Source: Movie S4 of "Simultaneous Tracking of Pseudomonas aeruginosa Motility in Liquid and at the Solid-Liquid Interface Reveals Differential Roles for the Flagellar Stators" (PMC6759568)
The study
The authors build a multimode microscope to follow single bacteria in bulk liquid and at a glass surface, and compare wild type with mutants lacking one or both of the flagellar motor's stators, MotAB and MotCD. P. aeruginosa is a rod with a single polar flagellum.

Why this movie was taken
Most imaging in the study is label-free and does not show the flagellum, so fluorescence was added to see it. These are wild-type cells (strain PAO1), grown to exponential phase, stained with Alexa Fluor 488 succinimidyl ester to make flagella visible, and resuspended in PBS. Cell bodies also appear in this single grey channel. Imaging is TIRF with a 488 nm laser and a 60x objective; the evanescent field is about 300 nm thick, so only what lies very close to the glass is lit. One panel, 13 frames at 10 Hz, clock from 0.0 to 1.2 s. A white scale bar is drawn; its length is not stated.

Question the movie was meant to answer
How do wild-type cells behave close to the glass, and when a flagellum is visible, where is it relative to the cell body and any direction of travel?

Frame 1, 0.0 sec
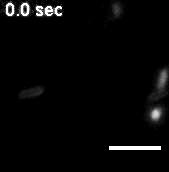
Each *P. aeruginosa* cell here is a rod driven by one helical flagellum at one pole. A rotary motor at its base turns the filament, and the MotAB and MotCD stators, known from other work to be powered by the proton gradient, supply the torque. In this species, rotation in one sense is known to push the body with the flagellum trailing, and reversal makes the flagellum lead and pull. The glass adds drag and adhesion, so a cell can swim along it, be tethered or stick. The dye reacts with amines on exposed protein, coating both filament and body. Brightness therefore reflects dye load as well as closeness to the glass.

At the start, several wild-type cells are already within the evanescent field, in different postures. One dim, evenly lit rod lies along the surface, and a brighter rod lies near the opposite edge, with a fainter elongated object just beyond its end. The compact, very bright spot nearby is probably a cell standing on one pole, though a dye aggregate could look similar. The faint patch at the top may be a cell mostly above the field. No flagellum is clearly resolved; the faint elongated object could be another cell or filament signal. One frame cannot show who is swimming and who is attached.

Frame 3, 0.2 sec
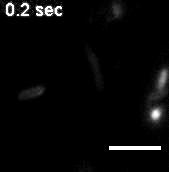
A swimming wild-type cell has now entered the evanescent field and crosses the gap between the settled cells. It is absent at 0.0 s, appears beside the clock at 0.1 s, and by 0.2 s its front has moved nearly two body lengths (judged against the attached rod), assuming it is one cell travelling deeper into the field. Movement this fast and directed points to flagellar propulsion rather than diffusion. Its axis also swings clockwise in this view, probably because the glass drags unequally on the counter-rotating body and filament, which is known to curve swimmers' paths.

The swimmer's signal is nearly twice the attached rod's length and thins at its rear by 0.2 s. That could be a trailing flagellum, but blur during exposure would also stretch it, so pushing is not established.

The other cells hold their places, suggesting attachment, and the left rod pivots only slightly. All the settled bodies brighten together by a fifth or more at 0.2 s, so their fuller outlines reflect the exposure or lighting and not filament motion. A second visitor, probably another cell, appears faintly at the lower edge at 0.2 s.

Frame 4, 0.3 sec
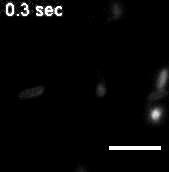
The swimming wild-type cell has slowed sharply and probably tipped up against the glass. Its front end advances only about a third of an attached rod's length, after covering about two body lengths in the previous interval. Its signal contracts from a long streak to a compact patch, shorter than the attached rod. That fits a cell whose leading pole is near the surface while the rest tilts up and out of the evanescent field. The patch is brighter although the settled cells are not, so the pole has come closer, its light is no longer smeared by travel, or both.

A pole catching on the glass would explain the stop, as would a motor pause or reversal; a cell caught while leaving the surface is also possible. A very faint extension remains on the trailing side, either receding body or flagellum. The collapse suggests that much of the earlier length was motion blur. The other cells hold their places.

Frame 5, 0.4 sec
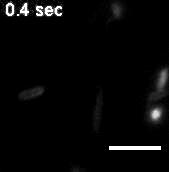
The swimming wild-type cell has broken free of its brief stop and is travelling again along almost the same heading. Its front end advances about 1.4 attached-rod lengths, against a third in the previous interval, and the compact patch becomes a dim streak nearly twice a rod's length. Resuming forward argues against firm adhesion or a single motor reversal, which should have backed the cell up. A transient catch on the glass or a motor pause fits better: in bulk liquid, PAO1 cells are known to pause to near zero speed and resume with little change of direction, whereas reversals turn them by nearly 180 degrees [PMC4817248]. Two quick reversals remain possible.

The streak starts where the patch sat, so much of its length is probably the body blurred by travel. Its dimness could reflect that spreading, a body slightly farther from the glass, or both. No flagellum separates from it, so pushing versus pulling stays open.

The cell at the top, still in place, shows a thin, faint extension from one end, present in much the same spot since the start, so it may be a flagellar filament held at the glass. The settled cells remain put.

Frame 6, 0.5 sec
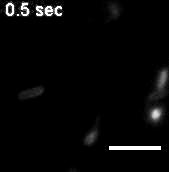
The swimming wild-type cell slows again and now appears to show its flagellum trailing behind it, which favours pushing, with the filament turning behind the body. Its front end advances only about half an attached rod's length, against 1.4 in the previous interval. With less blur, its signal condenses into a brighter body with a thin, dim extension from its rear pole. Smeared body light should be about as wide as the body, so this much narrower tail is probably filament, though it overlies the recent path and some blur could contribute. It also strengthens the case that the faint extension at 0.3 s was flagellum.

The body has swung farther clockwise, leaving the tail at an angle to its long axis. Wobble, bending near the filament's base or drag from the glass could do this. The body looks shorter than the attached rod, so it may be tilted, partly outside the evanescent field.

The top cell dims, perhaps lifting slightly from the glass; the others hold their places.

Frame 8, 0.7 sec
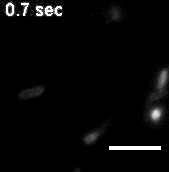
The swimming wild-type cell has stopped travelling and pivots nearly in place, and its tail now reads much more securely as a flagellum. Across 0.2 s the body's centre barely moves, although earlier the cell covered more than a rod's length in 0.1 s. The tail swings clockwise by roughly 30 degrees, almost all of it after 0.6 s, leaving the line of the earlier path. Blur from past travel could not follow the rear pole this way, so this is filament.

The body turns less, by about 20 degrees in the same sense, so the filament comes nearly into line with the body axis. A flexible joint at the filament's base probably straightened.

Before the tail swings, the front half of the body broadens at 0.6 s and is slim again by 0.7 s, as if the leading pole swept sideways during that exposure. The leading pole is therefore not firmly stuck. A loose catch on the glass, with thrust or surface drag swinging first the front and then the rear, would fit; a paused motor with Brownian turning could look similar. Individual filament turns are too fast for 10 Hz, so rotation remains unproven. The settled cells hold their places.

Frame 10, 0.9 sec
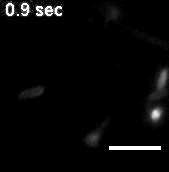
The formerly swimming wild-type cell stays in place, but its body now appears to swing about its flagellar pole. At 0.7 and 0.8 s the body is rod-like and the filament trails almost in line; by 0.9 s the body is a wedge, narrow where the flagellum joins and broad at the opposite pole, much like the brief broadening at 0.6 s but wider. A rigid rod whose free pole sweeps sideways during the exposure would give this shape. The filament also turns by under about 10 degrees anticlockwise, undoing a little of its earlier swing. A repeated sweep of the leading pole makes a catch there unlikely: the hold is probably nearer the flagellar end. Motor torque on a held filament could drive the swing, though wobble, Brownian turning or tilt remain possible.

A faint, nearly straight streak, about two rod lengths long, appears only at 0.9 s, running between the top cell and the near edge of the field. It is about as wide as the first swimmer's travel streaks and wider than the resolved filament, so it is probably another swimmer blurred by travel at a similar speed, entering from outside the field. The faint visitor at the lower edge, present from 0.2 to 0.8 s, has gone. The left rod remains attached.

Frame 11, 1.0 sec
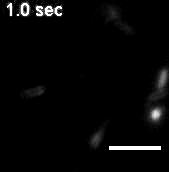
The formerly swimming wild-type cell remains held near its flagellar end while its body swings anticlockwise, carrying the free pole away from the attached left rod. The broad wedge seen at 0.9 s narrows back to a slim body lying along one side of it, which supports the idea that the wedge was a rod sweeping during the exposure. The filament's far end hardly moves, and the filament again lies nearly in line with the body, so the hold may be on the filament rather than the pole. Motor torque could turn a body tethered this way, but one partial swing, opposite to the earlier clockwise turns, could also be Brownian or a response to drag. The cell's total signal falls by about a quarter while the brightest settled cells barely change, so it may be tilting or lifting slightly from the glass.

The faint streak beside the top cell has become a shorter, brighter object, about a rod long, touching that cell and lying along the streak's line. This favours a second swimmer that came in from the near edge and slowed or stopped, although the top cell's own filament is not excluded. The other cells stay attached; the left rod's outer end dims, perhaps lifting slightly.

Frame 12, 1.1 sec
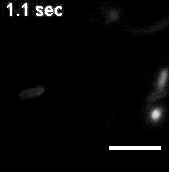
The formerly swimming wild-type cell has let go of its site within 0.1 s, possibly leaving flagellum-first. Its body is gone from where it sat, and only a barely visible thin trace remains. The brighter part of the trace lies where the outer part of the filament had been; an even fainter part carries on past the filament's former far end, for roughly half a rod length, nearly along the direction the flagellum pointed. The trace is about as thin as the filament and thinner than a body blurred by travel, so it may be mostly filament. Motor reversal could do this: the filament would lead and pull the cell back off the hold. The body lifting out of the evanescent field while its filament lingered there for part of the exposure would look much the same, so neither reversal nor direction is secure. Either way the hold was temporary.

Beside the top cell, the short object has become a smooth arc about two rod lengths long, reaching the near edge. Read as one cell, the second swimmer came in from that edge, reached the top cell and is now heading back out. It sets off nearly opposite to its inbound line, then curves, as surface drag is known to cause. A motor reversal would turn it back this way, since PAO1 reversals are known to turn cells by close to 180 degrees [PMC4817248]; a tight U-turn, rebound from the top cell or a different cell remains possible. The left rod's outer end has largely recovered, so its dimming at 1.0 s was not lasting detachment.

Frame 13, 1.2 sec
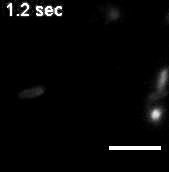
The first swimmer has now left the lit layer, so its visit to the glass was brief. Its faint trace is gone and no cell reappears further along its line. At its earlier speeds it would still be within the imaged area, so it has probably risen out of the evanescent field, although a faster exit past the edge is possible. With no second position, a flagellum-first departure, and the motor reversal behind it, remain unconfirmed guesses.

The curved track beside the top cell has also vanished, leaving only a dim patch at the near edge where the arc ended. That fits a second swimmer, blurred along its path at 1.1 s, now crossing out of view by the same side it came from. It supports the turn beside the top cell, and so a reversal or U-turn, but the flagellum is not seen. The top cell stays put without the arc, which weakens the idea that it was that cell's own filament, though a lifted filament is not excluded.

The settled cells hold position, showing attachment that outlasts the movie's 1.2 s, unlike the first swimmer's short catch.

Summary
Each *P. aeruginosa* cell is driven by one polar flagellum whose motor draws torque from MotAB and MotCD, while the glass adds drag and adhesion. Several wild-type cells stay in the evanescent field throughout 0.0–1.2 s, which indicates attachment. One swimmer enters at about 0.1 s, nearly stops at 0.3 s, resumes almost the same heading at 0.4 s and slows again at 0.5 s with a thin filament behind it. By 0.7 s it is held in place and has pivoted so that filament and body lie nearly in line. Its leading pole appears to sweep sideways at 0.6 s and again at 0.9–1.0 s, which suggests a hold near the flagellar end. At 1.1 s it lets go, leaving only a very faint trace, and by 1.2 s it is gone, most likely risen out of the lit layer. A probable second swimmer comes in from the near edge at 0.9 s, reaches the top cell at 1.0 s, turns back at 1.1 s and is at the edge again at 1.2 s. Another faint object, probably a cell, lies at the lower edge from 0.2 to 0.8 s and is absent at 0.9 s.

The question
The movie answers this partly. Wild-type cells near the glass either stay attached or visit for about a second or less, stopping, turning and leaving (0.1–1.2 s). The flagellum is clearest on the first swimmer, as a single thin filament from one pole. It lies behind the body relative to the recent travel at 0.5 s, which favours pushing, and is most convincing at 0.7 s, when the cell is no longer travelling. The departure at 1.1 s may point the other way, flagellum leading, but rests on one very faint trace that largely overlies the filament's old position, so it is not secure. Filament rotation is not resolved at 10 Hz, and no flagellum is clearly resolved on the attached cells, so neither motor direction nor their attachment point is shown.

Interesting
1. The swimmer stops and restarts on nearly the same heading (0.3–0.4 s). This could be a brief catch on the glass or a motor pause, which is known in bulk liquid to leave the heading little changed [PMC4817248]. The speed change is clear, the cause uncertain. Imaging labelled filaments at several hundred hertz, on passivated glass and in pilus mutants, would separate them.

2. The swimmer appears held near its flagellar end, then released (0.6–1.1 s). The filament may act as a short-lived tether, which motor reversal or simple lifting could end. I am moderately sure of the hold and unsure of how it ended. High-speed imaging of many releases, including in mutants locked in one rotation sense and in single-stator mutants, would test it.

3. A second swimmer seems to come in, reach the top cell and head back out the same side (0.9–1.2 s). Its outward path starts nearly opposite to its inward one, as a motor reversal would give, but a U-turn, a rebound or two cells would look similar. I am fairly sure of the turn-back and unsure of the cause. Seeing whether the same pole then leads, at higher frame rate, would decide.

4. The left rod's outer end dims at 1.0 s and largely recovers by 1.1 s. An attached cell may lift one end while held by the other. Confidence is low, since this is one dim frame. Longer TIRF recordings with a simultaneous epifluorescence view would distinguish height from signal noise.

